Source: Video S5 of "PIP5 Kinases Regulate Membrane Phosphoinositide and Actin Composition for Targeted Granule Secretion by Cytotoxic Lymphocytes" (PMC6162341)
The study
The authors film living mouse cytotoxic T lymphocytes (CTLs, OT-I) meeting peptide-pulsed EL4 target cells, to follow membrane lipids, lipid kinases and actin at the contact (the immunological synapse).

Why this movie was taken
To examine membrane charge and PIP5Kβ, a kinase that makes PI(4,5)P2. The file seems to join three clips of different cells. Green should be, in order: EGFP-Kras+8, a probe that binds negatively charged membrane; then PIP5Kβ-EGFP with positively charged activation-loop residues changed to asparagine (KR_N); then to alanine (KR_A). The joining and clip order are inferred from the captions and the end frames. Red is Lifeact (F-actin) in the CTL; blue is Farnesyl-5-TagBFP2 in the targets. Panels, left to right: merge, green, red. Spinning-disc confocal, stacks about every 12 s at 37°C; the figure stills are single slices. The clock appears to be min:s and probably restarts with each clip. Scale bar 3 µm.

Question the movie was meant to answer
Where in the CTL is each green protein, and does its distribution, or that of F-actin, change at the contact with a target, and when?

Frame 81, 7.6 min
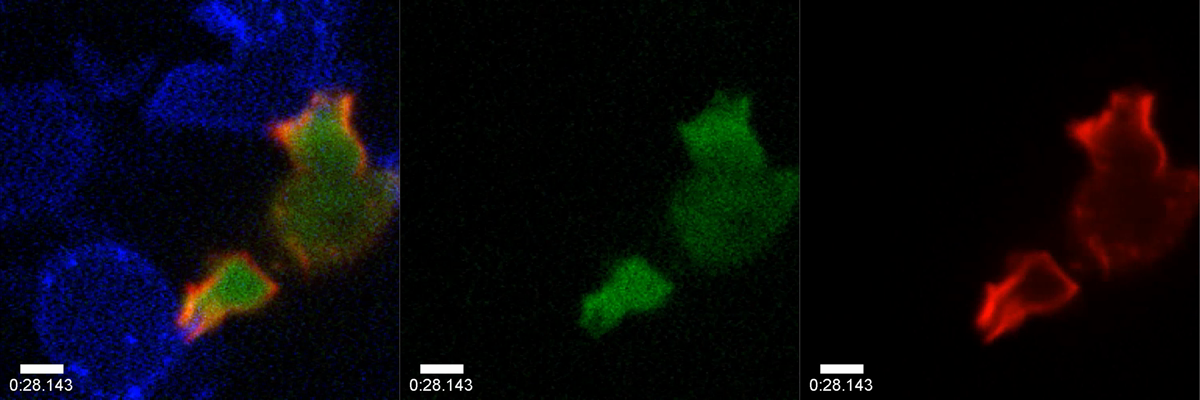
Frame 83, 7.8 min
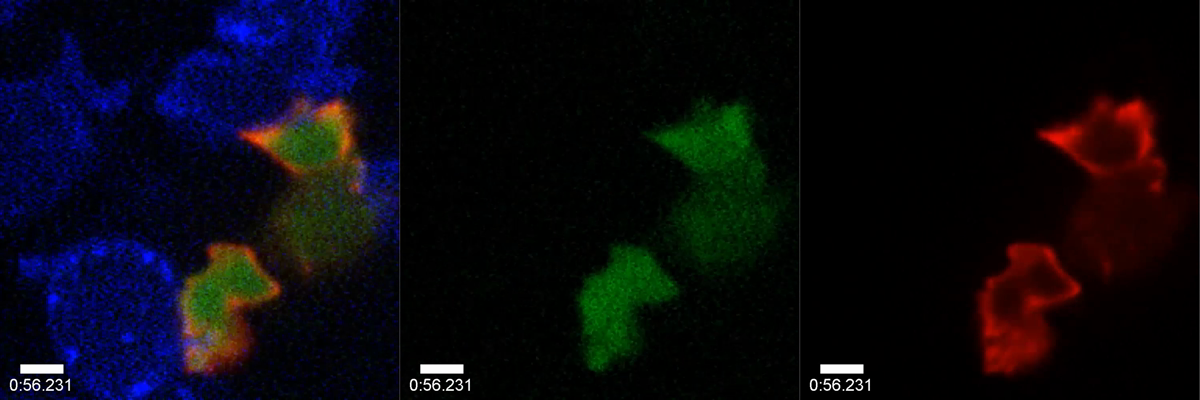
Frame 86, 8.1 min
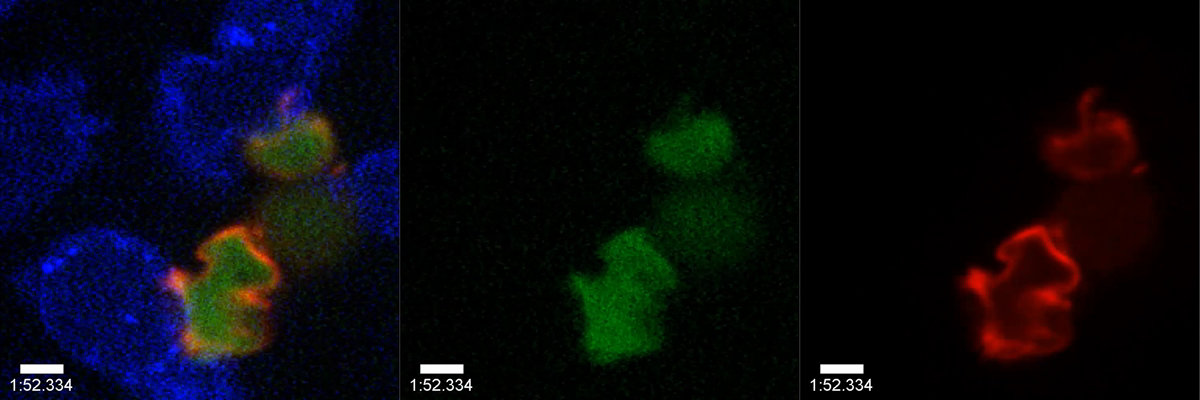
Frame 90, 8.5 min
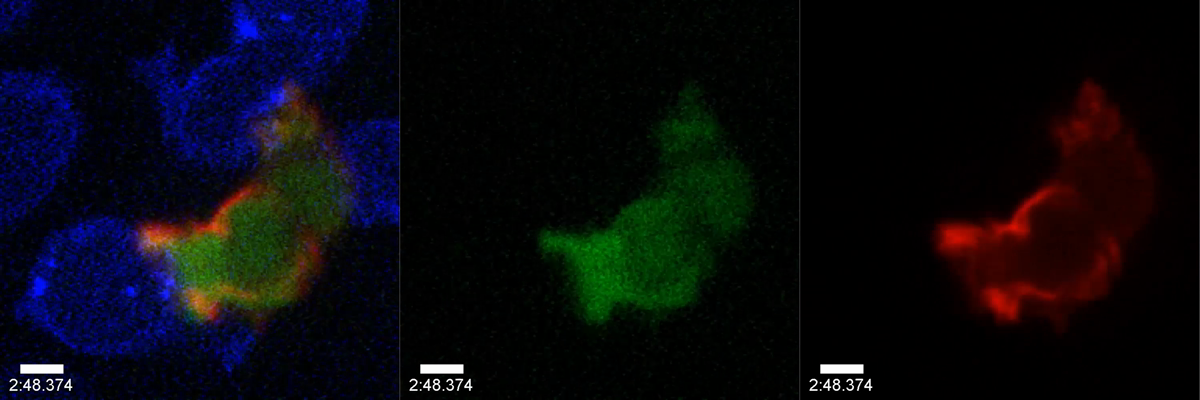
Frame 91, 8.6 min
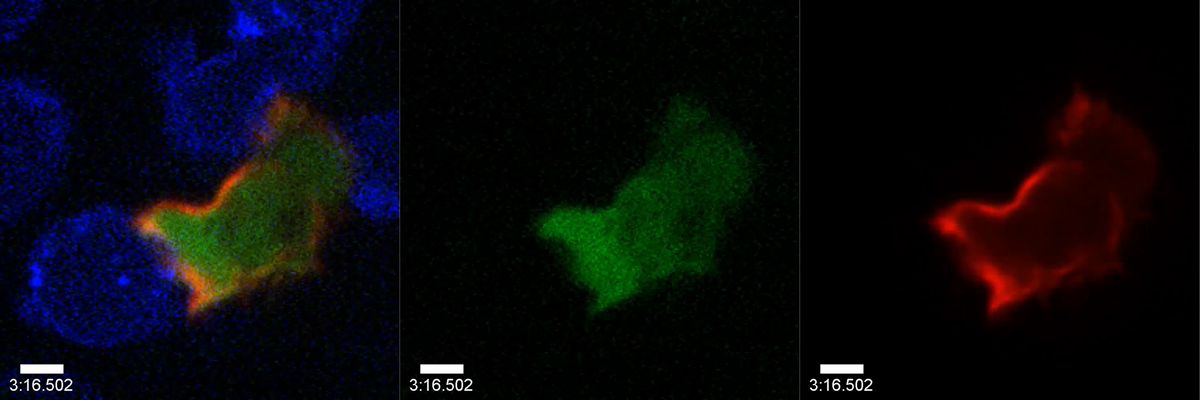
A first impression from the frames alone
Bright farnesyl-BFP beads build up around the rim of the engaged target, then become fewer. The notes treat this target as unchanged, but its membrane label does change. Only a few bright spots are visible at 0:28-0:56. More appear by 3:16-4:12, and by 5:08-6:04 a row of large beads lines much of the rim, mostly away from the CTL. They become fewer by 7:57-11:41. The build-up follows the CTL's actin-clearance phase (2:48-4:12) and peaks as synaptic actin recovers. Inference: this could be a target response to attack, such as calcium-triggered membrane repair, endocytosis or small blebs. It could also be target ruffling, endosomes moving to the cortex, or the slice reaching a more folded part of the surface. Neither perforin nor calcium was imaged.

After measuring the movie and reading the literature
Bright membrane spots multiply on one attacked cell
In one tumour cell out of the three filmed in this movie, bright membrane-label spots along the edge seen in a single optical slice increased about 2.5- to 4-fold while a killer T cell held it; the cause, and whether the spots are new, could not be tested.

No cause can be assigned: there is no z-stack, untouched matched target, perforin-deficient CTL, or calcium or granule reporter. What is seen is an increase of farnesyl-BFP spots in one slice of one target, 1 of 3 engaged targets in this movie, with no comparable persistent build-up in 0 of 4 other movies inspected by eye.

In that cell, spot area outside the synapse rose from 0.56-2.4 um2 at 0:00-1:24 to 5.5-6.5 um2 at 5:08-7:01. A common sector gave about 2.8-fold, with planted spots recovered and little noise. Other measures are weaker: a fixed ring gave about 2.5-fold with a dip at 2:48-3:16, rim coverage rose from 24-38% to 43-55%, and the strictest threshold shows no distinct 5-7 minute peak.

Two parts of the first description fail. Spots were present at the start, about seven by 0:56. The later decline is mostly signal loss: the interior falls from 57 to 31, while normalised spot area stays high. Some spots do merge or disappear after 10:45.

The leading reading, at about 40%, is that existing membrane was gathered or brought into view as the target moved and retracted protrusions. A tail, probably its own, disappears by 3:16, the centre shifts, and the lower-left patch sits where a protrusion met the rim. The left spots stay put in the image while the cell moves. Against this, circularity hardly changes, another target in mmc3 rounds with only a weak patch, and the lower-right row grows in place on rim that was clean.

A response to engagement is about 18%. In its favour, the upper/right targets show no rise and the left target has almost no spots. They are imperfect controls, since CTL parts touched the upper cell. Against it, signal was already rising by 1:52-2:20, spots lie mostly away from the contact, and clips A and B lack the pattern. A slice effect (about 25%) remains possible because the paper recorded 12-18 planes but shows one.

Fig. 6, the figure for this experiment, shows a cropped target and no time course; text passages and the supplement treat EL4-blue as a marker. The nearest opened account, PMC9288431, describes repair proteins at the synapse. What is left as new is small: one cell's spots away from the synapse, cause untested.

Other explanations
(1) Slice or focus effect with constant spot number in 3D, about 25%. FOR: one Z-plane shown from stacks 0.8 um apart; target section 103, 83, 95 um2 at 0:00, 3:16, 5:08; internal spot vanishes after 3:16. AGAINST: no common shift of cells and no trend in the upper/right targets (bright area 2.4-4.2 early, 2.0-4.9 later), though these do not exclude a change of plane for one cell.
(2) Target response to engagement or attack, about 18%. FOR: timing; upper/right targets show no rise and the left target almost no spots, so the rise is specific to the engaged cell in this field. The upper target was also touched by CTL parts early, so it is not a clean untouched control. AGAINST: normalised signal is already rising at 1:52-2:20; spots mostly lie away from the synapse; no comparable rise in engaged clips A and B. The test of attack itself was not possible.
(3) Ordinary endosome or macropinosome traffic, about 14%. FOR: spots pre-exist, many just inside the rim; other clip C targets are spotted (median 4). AGAINST: sustained rise in one cell only.
(4) Noise/display artefact, about 3%. AGAINST: noise floor and planted spots. Signal loss does explain most of the reported decline.

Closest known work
Nearest opened: PMC9288431, commentary on Ritter et al. 2022: OT-I CTLs, membrane repair proteins recruited in the target at the synapse. Same: target membrane response to OT-I CTL. Differs: at the contact, with damage reporter; primary paper not found. What is left as new: only a one-cell increase of farnesyl spots away from the synapse, cause untested.
PMC7614748 (opened passages): targets take up CTL ectosomes. Differs: at the synapse, CTL cargo, EM.
PMC4448150 (opened passages): same EL4-blue line; no target puncta in passages found.
PMC6881447 (opened passages): perforin binds EL4 uniformly. Differs: purified perforin, no farnesyl spots.
PMC7793866 (abstract only): farnesylated PRL-1 also on endosomes. Differs: other protein.
PMC8410835 (abstract only): reversible perforin damage. Differs: no membrane-marker spots.

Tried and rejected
First segmentation overestimated the outline; its counts were discarded (they rose only late, at 8:25-9:49). Replaced by traced rim and normalised spot area. A travelling wave or rolling, suggested by the kymograph in a check, was rejected: left spots barely move in the image. A common field jump was not found; slow z-change is not excluded. The automatic scan of other movies failed once, then ran. It gave contrary values: up to 6 spots in clip A and up to 8 in mmc3. By eye clip A's main target is smooth, but I did not trace those detections, so negatives rest on eye inspection. In a check the printed second for frame 86 is wrong (stamp 1:52).

